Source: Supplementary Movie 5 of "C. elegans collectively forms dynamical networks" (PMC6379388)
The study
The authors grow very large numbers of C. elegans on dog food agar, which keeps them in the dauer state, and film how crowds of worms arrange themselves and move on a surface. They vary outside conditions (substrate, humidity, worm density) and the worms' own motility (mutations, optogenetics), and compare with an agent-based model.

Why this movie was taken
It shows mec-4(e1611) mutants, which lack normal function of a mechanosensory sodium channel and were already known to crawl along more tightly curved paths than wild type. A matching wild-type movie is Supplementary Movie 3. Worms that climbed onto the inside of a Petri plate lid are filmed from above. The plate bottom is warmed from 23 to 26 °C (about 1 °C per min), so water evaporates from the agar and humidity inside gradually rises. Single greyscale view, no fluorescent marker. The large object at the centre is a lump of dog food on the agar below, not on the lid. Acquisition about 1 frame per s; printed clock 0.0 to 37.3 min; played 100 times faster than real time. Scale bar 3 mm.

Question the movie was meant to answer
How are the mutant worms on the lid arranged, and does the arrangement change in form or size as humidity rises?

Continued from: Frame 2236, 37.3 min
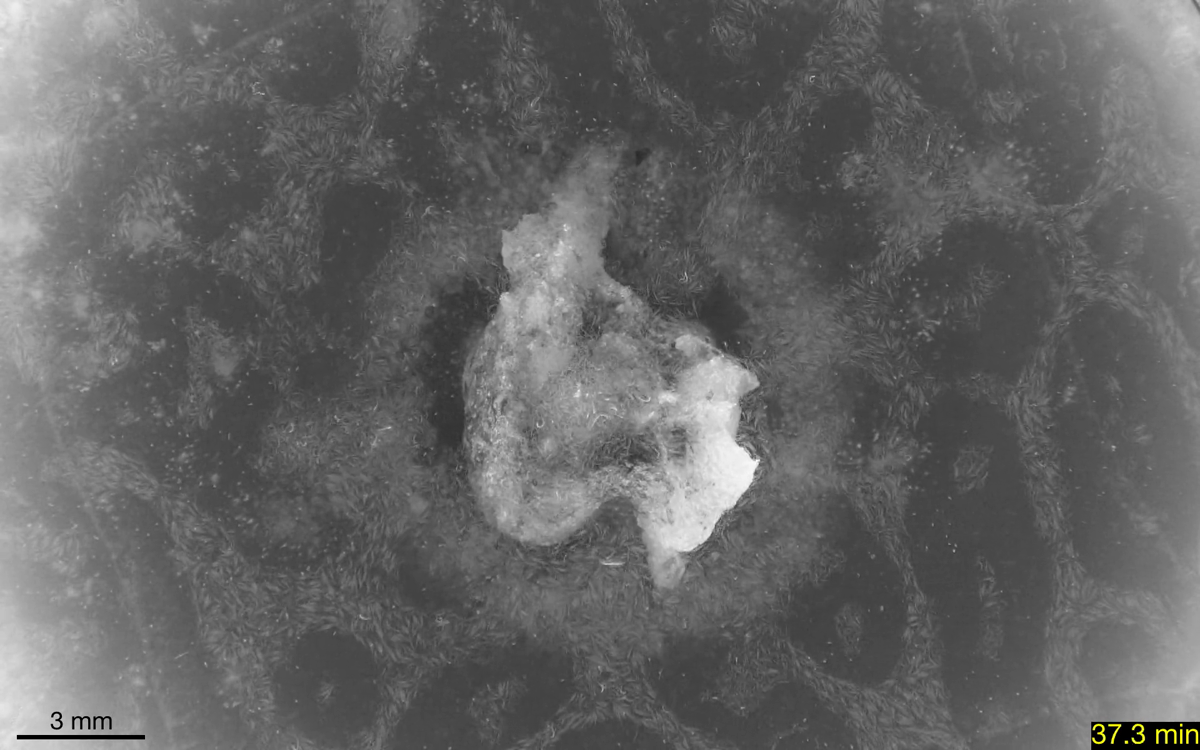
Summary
Crawling pulls worms apart and carries them to new neighbours, while meniscus attraction probably holds touching worms together. In the first three minutes the mec-4 mutants made a fine mesh of thin, crooked strands around gaps of 0.5–1 mm, replacing most strands within about a minute. Coarsening began at about 3–4 min: by 4.3 min the mesh had lost roughly a fifth of its compartments, by 7.3 min nearly half, and strands lasted longer. It was strongest above and to the right of the food; the rest followed later. By 12.1 min broken walls had been absorbed into thicker bundles around gaps of mostly 1.3–2.3 mm. From 14 to 21.9 min the network partly opened into branches, hooks and rounded islands, with some pieces 1.5–2 mm wide. Worms still crawled inside bundles, but links changed more slowly, which suggests that stronger cohesion kept them in place. Later, bundle tips also rebuilt links. From about 28 min, worms around the food spread into a disordered sheet, and some outer bundles loosened, so the crowd ended as a mixture of sheet, bundles and clumps. Network formation evidently does not require normal mec-4 function.

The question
The mutants start as a dynamic network, and both its size and its form change. The 0.0 and 1.9 min frames show the fine mesh, 4.3–7.3 min its first coarsening, 12.1 min wider compartments and thicker walls, 21.9 min broad, partly disconnected bundles, and 37.3 min partial spreading into a sheet. The matched wild-type movie (Supplementary Movie 3) follows a similar course: fine mesh, thick bundles, then broad masses. Measured the same way, typical gaps widen from about 0.8 to 2.2 mm in wild type and from about 0.7 to 1.7 mm in the mutant over 12.5 min, so the mutant mesh is somewhat finer but coarsens by a similar factor. With one plate each and unmeasured worm density, that difference cannot be assigned to tight turning. In wild type, bundles also briefly sprouted fine branches across large areas at about 19 min, a reversal of that extent not seen in the mutants. The movie answers the descriptive question clearly, but answers only partly whether humidity is the cause: the authors describe stronger attraction and alignment with rising humidity in wild type, yet humidity is not displayed here, this movie has no constant-humidity control, and temperature, elapsed time and worm number on the lid could contribute.

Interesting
1. A detached island drew in its branches and rounded between about 10 and 13 min without losing area, then stayed compact for many minutes. Worm cohesion may act like surface tension. I am confident of the rounding, moderately of the cause. Surfactant, or immobilized worms at fixed humidity, would separate capillary force from active crawling.

2. Early elongated, curved clumps shortened, rounded or were drawn into walls by 12.1 min. They may be hanging dauer columns that return worms to the lid. I am unsure, because height is not visible; side-view imaging with sparsely labelled worms would test it.

3. Late worms around the food lost alignment and spread while outer bundles persisted. Wild type also ends with broad, disordered masses around its food, so this is probably not specific to the mutant. A thicker local water film could weaken menisci, or worms could be arriving from the food. I am confident of the spreading but not the cause; condensation may exaggerate blurred edges. Film-thickness measurement, local drying and tracking labelled worms from the food would distinguish these.

